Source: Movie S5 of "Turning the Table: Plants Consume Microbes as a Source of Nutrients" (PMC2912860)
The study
The authors add non-pathogenic, non-symbiotic microbes (E. coli or the yeast Saccharomyces cerevisiae) carrying green fluorescent protein to the roots of intact tomato and Arabidopsis plants, and use microscopy and other assays to test how roots and microbes interact.

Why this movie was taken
It looks at root tissue in transverse section, rather than at whole roots from outside. Tomato plants in hydroponic culture were incubated overnight with GFP yeast; roots were washed, and regions with high fluorescence were cut out, embedded in agarose, hand-sectioned and viewed by confocal microscopy. Green is GFP fused to the yeast enzyme TDH3, made constitutively by the yeast; the authors use it to judge yeast activity. The grey image appears to be transmitted light. Yeast cells are about 3–5 µm across. Single panel, 10 frames, no clock or scale bar. The paper does not say whether successive frames are time points or focal planes.

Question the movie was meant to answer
Where, if anywhere, are yeast cells located relative to the plant cells and walls in the sectioned root?

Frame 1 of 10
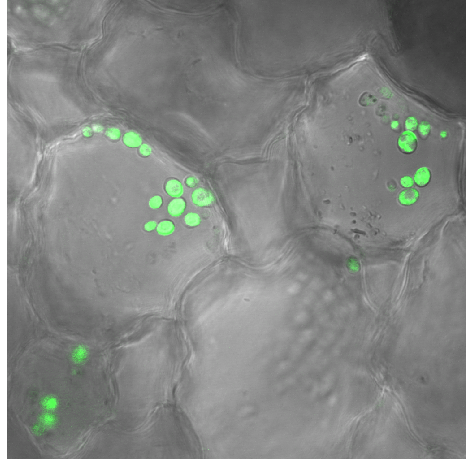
Large, thin-walled root cells, probably cortical parenchyma, meet wall to wall in this section of tomato root. In life, such a cell is mostly vacuole, with a thin layer of cytoplasm pressed against the wall, and its cellulose–pectin mesh has nanometre-scale pores that should bar a 3–5 µm yeast. The experiment asks whether yeast nevertheless get past the wall after a night with the intact root.

Here, yeast lie within the outlines of at least three plant cells, while most neighbours hold none. In one, a row follows the inner face of the wall and a looser cluster sits nearby in the lumen. Small cells touching larger ones could be buds, but one image cannot show division.

TDH3 is a cytosolic glycolytic enzyme, so bright yeast still hold plenty of the protein, though much of their signal is saturated and equal brightness need not mean equal amounts. Darker centres in some, sharpest in the lowest bright yeast of the right host cell, are probably their vacuoles. Other yeast bodies beside bright ones there are faint or nearly empty, perhaps having lost or degraded their GFP, though some may simply be out of focus.

One plane cannot settle entry: yeast may lie above or below the cells, or have been washed into cells opened by the blade. Nor are plant membranes labelled, so inside the wall need not mean inside living cytoplasm.

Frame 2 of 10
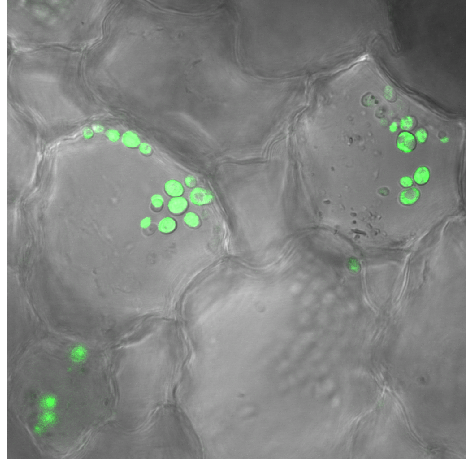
The yeast are loose in watery fluid inside the plant cells. In the right-hand host cell, a bright yeast beside the largest one shifts by nearly half its diameter and a dim one moves about as far, while walls and debris stay put. Directions differ between neighbours, so neither section drift nor a shared cytoplasmic stream explains this. *S. cerevisiae* has no flagella, so Brownian jostling is likeliest, and successive frames are probably time points in one plane.

The yeast beside the wall junction below barely moves, perhaps wedged or stuck there; the row along the wall of the other host cell also keeps its order.

A few yeast show GFP displaced from their outline, probably because they moved between the two scans, so an empty-looking ring need not be a dead yeast. The dim mobile one, however, stays weak within a clear outline, supporting low GFP. Free movement fits a vacuole or a cut, fluid-filled cell, so entry remains unsettled.

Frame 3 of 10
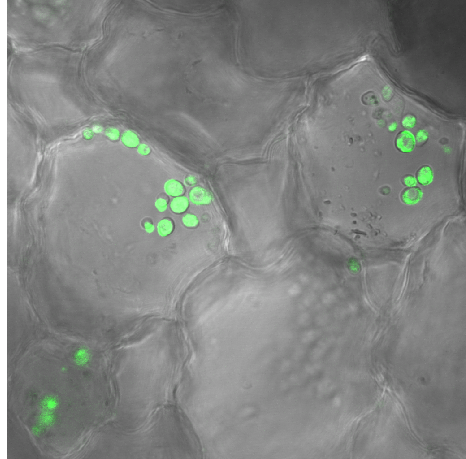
The yeast keep jostling in place inside their host cells, and none crosses a wall. The smallest bright yeast in the right host cell makes the longest move, drifting more than its own diameter along the outer wall, and it dims as it goes, perhaps by leaving focus.

In the left host cell's cluster, the two small yeast at the inner edge have moved back toward the group, and their GFP now lies on the opposite side of the outline from before. That reversal supports motion between scans over empty cells, and a back-and-forth wander is what Brownian motion predicts. The lower of the two closes on its larger neighbour by a quarter of the distance between their centres, so it is a separate cell, not an attached bud.

In the right host cell, the lower three bright yeast shift together toward the outer wall with their spacing nearly kept, while the largest yeast above them hardly moves. The trio probably adheres, perhaps as mother and bud, or a slight local flow carries it, since a dim neighbour drifts the same way.

A weakly fluorescent yeast beside the left cluster becomes clearer, probably by drifting into focus. The wall-lining row stays in order, so contact with the wall may restrain it.

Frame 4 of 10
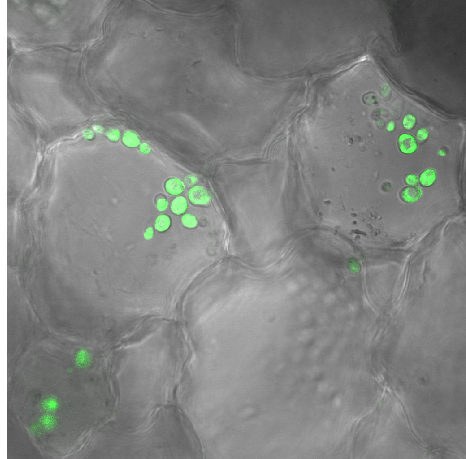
The yeast go on wandering independently, still confined inside the same walls, with no entry or division. Their GFP is fading slowly: in the lower-left host cell, where little of the signal is saturated, it is about 15% below the start. Yeast in other host cells fade too while the walls stay sharp, so photobleaching is likelier than digestion.

In the left host cell's cluster, the small inner yeast and its larger neighbour move in opposite directions, one away from the group and the other into it. The small yeast's empty crescent vanishes as GFP and outline coincide, so that crescent was motion, not lost protein. The small yeast above shows one, so a dim yeast partly overlapping it remains possible.

In the right host cell, the trio no longer shifts together: the outermost yeast swings around the smallest, while the distances to that one barely change. My suggestion of local flow therefore weakens; a loose, hinge-like adhesion fits better. The little yeast near the outer wall drifts inward.

Blurred yeast in the lower-left host cell also separate slightly, so that cell's interior is probably fluid too. The wall-lining row barely moves. Mobility shows open fluid, but cannot say whether a living cell holds it.

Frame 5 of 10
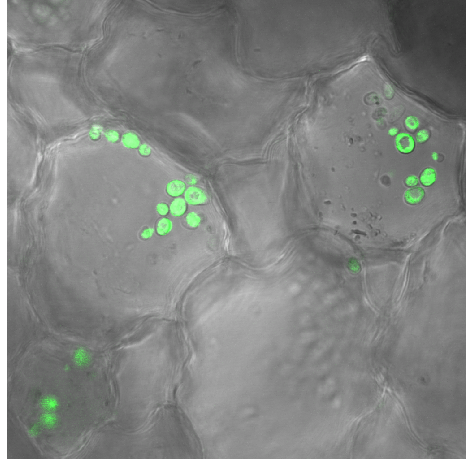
The yeast keep diffusing in the fluid of their host cells, and the wall-lining row now proves less fixed than I said. Its end yeast slides along the wall by about half its diameter until it overlaps its paler neighbour, while the rest barely shift, so the wall does not hold every member firmly.

In the left cluster, GFP again fills the upper small yeast's outline, making the overlapping dim yeast I considered unlikely: that crescent was motion. New crescents appear on its lower companion and on the yeast nearest the wall.

In the right host cell, the largest yeast completes a change begun over the last two frames: its centre darkens until GFP forms a sharp ring, and the yeast above it gains a dark centre too. Their vacuoles are probably coming into the optical plane as the cells roll or bob; the trio's lower member has shown such a centre from the start. Clean exclusion suggests intact internal membranes, so these yeast may well be alive, though nothing here tests that. The trio hardly moves, consistent with adhesion.

No yeast crosses a wall, so how they got inside remains unanswered.

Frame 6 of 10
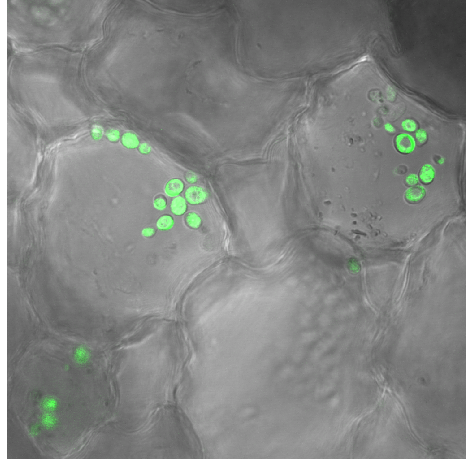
The yeast still wander without crossing a wall, and the smallest bodies travel farthest, as diffusion predicts. In the right host cell, the outline of a dark, nearly unlabelled body moves almost two of its diameters toward the trio, while the trio keeps its contacts. A faint GFP patch stays beside it but shifts much less, so some of the jump probably fell between the two scans. The body may be a weakly fluorescent yeast rather than debris.

The small yeast near the outer wall has its GFP on the opposite side of its outline from before, again motion between scans. The largest yeast keeps its sharp vacuolar ring, while the dark centre of the one above shrinks, probably because it rolled or bobbed. Among the dim bodies, a large oval shows a clear outline with almost no GFP, better explained by lost or little protein than by motion.

At the end of the wall-lining row, the GFP of two yeast merges into one patch. They were plainly separate before the end yeast slid along the wall, and the paler one's bright refractile spot still sits above it, so two cells overlap at different depths.

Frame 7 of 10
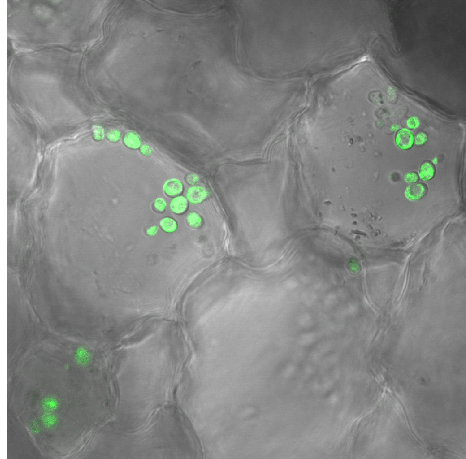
The yeast keep diffusing within the same walls, and approaches are made and undone. In the right host cell, the dark, weakly fluorescent body backs away from the trio, as undirected Brownian motion predicts, with its faint GFP patch on the same side, which still fits a yeast holding little protein. Meanwhile the smallest bright yeast, after wandering down beside the outer wall, reaches the trio's outermost member.

The trio shifts slightly toward the largest yeast with its contacts intact, supporting adhesion. The largest moves the same way but its side neighbour moves oppositely, so a shared current is unlikely. The trio's lower member keeps the same dark centre it has had throughout, as a vacuole would. The small yeast beside the largest moves closer and dims more than its neighbours, more likely by leaving focus than by losing protein so quickly.

In the left cluster, the upper small yeast's crescent switches sides, again identifying motion. Near the wall corner below the cluster, a dark body and a larger oval outline, both with scarcely any GFP, become distinct, so dim yeast-like bodies are not confined to the right host cell. The wall-lining row keeps its order. No yeast enters, leaves or divides.

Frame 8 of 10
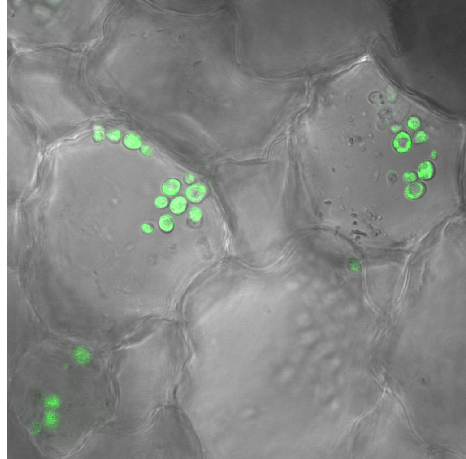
The yeast go on wandering in their host cells' fluid, and none crosses a wall or divides. In the left cluster, the small inner yeast drifts further from its larger neighbour, while the one above it moves back toward the group and its GFP refills its outline. The yeast nearest the lower wall gains a wide empty crescent, most likely from motion between scans; a dim yeast behind it is the alternative. At the end of the wall-lining row, the two overlapping yeast can again be told apart as two lobes.

In the right host cell, the largest yeast shifts inward and its dark centre widens, consistent with its vacuole turning further into the optical plane. The trio keeps its contacts. The dark body edges only slightly further from it, now with a clearer cell-like outline and faint GFP, which strengthens the case for a yeast holding little protein.

GFP across the field has now fallen by about a fifth, in sharp and blurred yeast alike, as photobleaching would produce. The dim bodies were weak from the start while their neighbours were saturated, so bleaching during the movie does not explain them; their low GFP belongs to individual yeast, not to the whole host cell.

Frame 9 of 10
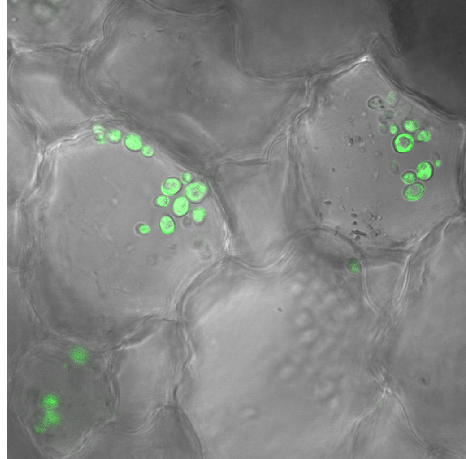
The yeast keep diffusing inside their host cells. Beside the left cluster's lower-wall yeast, which has moved toward the wall, a distinct, nearly unlabelled round body now stands alone. It is probably a small yeast with little GFP, perhaps the dim one that lay on the wall side of this yeast in earlier frames, though debris is possible. It may have been hidden in the last frame's crescent, but that crescent was about as wide as the bright yeast itself, so motion between scans still explains most of it. The small inner yeast now shows a crescent of its own, which also fits motion between scans.

At the end of the wall-lining row, GFP splits into an upper patch, where the paler yeast has been all along, and a lower one displaced from its outline. Two yeast therefore remain there, and the lower probably moved while being scanned.

In the right host cell, the dim body wanders about its own diameter toward the largest yeast, while the trio keeps its contacts. The small yeast beside the largest brightens again against the general fading, supporting a focus change over protein loss. No yeast crosses a wall, so the route inside remains unknown.

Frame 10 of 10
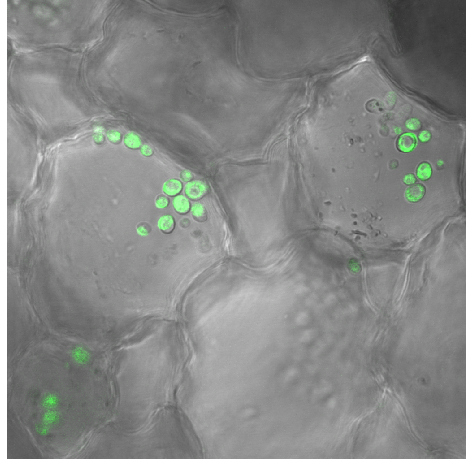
The yeast end the series still diffusing inside the same host cells, with none crossing a wall or dividing. In the left cluster, the small round body near the lower-wall yeast now shows faint GFP within a crisp outline, which favours a yeast with little protein over debris. The bright yeast has a crescent again, now clearly apart from this body, and the small inner yeast's crescent switches sides, so both fit motion between scans. At the end of the wall-lining row, a sharply outlined yeast still sits below a blurred fluorescent one, two cells at different depths.

In the right host cell, the largest yeast keeps its vacuolar ring and the trio its contacts, while the dim body shifts by less than half its diameter.

GFP ends about a quarter lower across the field than it began, and a third lower in the lower-left host cell. Because yeast in every host cell fade while the walls stay in focus, photobleaching is the simplest cause, and this fading is not evidence of digestion.

Across the series, yeast lie free within the walls of several root cells, and some probably remain intact. Whether they entered before sectioning, and whether those host cells were alive, stays unresolved.

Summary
Thin-walled tomato root cells, probably cortical, enclose fluid spaces in which GFP yeast move but stay confined. With no clock, times are frame numbers. In frame 1, yeast lie within the outlines of at least three plant cells, while many neighbours show none. From frame 2, neighbouring yeast shift in different directions while the walls stay still and in focus. This fits Brownian motion in one plane of a time series better than a stack of focal planes.

Through frame 10, small yeast wander and reverse; the smallest bright one ends about four diameters from its start. A trio in the right host cell keeps its contacts, and the row along the left host cell's wall stays mostly in order, with two yeast overlapping at its end from frame 5. One trio member shows a vacuole-like dark centre throughout, and the largest yeast gains one over frames 3–5, probably by rolling or bobbing. This sharp exclusion of GFP suggests that some yeast remain intact. Many empty crescents were motion between scans, but a few bodies are weakly fluorescent from the start. GFP falls steadily, by about 28% across the field, in all host cells that hold yeast. Photobleaching is the simplest cause. I saw no wall crossing or division.

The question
Partly answered. Frame 1 places yeast inside plant cell outlines, in the lumen and along the inner wall face, in focus together with nearby walls; one more lies beside a wall junction. Frames 2–10 strengthen this, because yeast move in fluid yet remain within the same outlines.

The movie does not show that they entered before cutting. The blade could have opened cells and carried yeast in, or yeast could lie in fluid above them. The study's Movie S2 shows yeast jostling within root hairs of Arabidopsis viewed whole, where a blade is a less likely explanation, but that is another species and cell type. Without depth sections or a plant membrane marker, this movie cannot separate living cytoplasm, vacuole, dead lumen and the space between wall and plasma membrane, where other yeasts have been reported in root cells (PMC6164190). It shows no route through the wall.

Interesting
1. Weakly fluorescent yeast-like bodies lie beside bright yeast (right host cell throughout; left host cell beside the cluster, and near the wall from about frame 7). Individual yeast may be dying, being digested or expressing little GFP. I am fairly sure the difference is real, because they start dim, but not of its cause. A viability dye plus a stable second reporter, followed for hours with bleaching controls and compared with yeast kept without roots, would test this.

2. Yeast jostle, yet the clusters do not disperse. They may adhere, sit in a confined compartment, or simply have had too little time. My confidence is moderate. Timed tracking would give mobility, and tonoplast and plasma membrane markers with a plant viability dye would identify the compartment.

3. Blurred, rounded bodies without visible GFP fill part of the large lower central cell, and their pattern rearranges from frame to frame while the surrounding walls stay still, so they are probably loose. They could be yeast lacking GFP or out of focus, plastids or starch grains. Similar blurred, moving bodies appear in a root cell in Movie S2, which does not identify them either. My confidence in their identity is low. Focal stacks with iodine, chitin staining and roots without yeast would distinguish these.

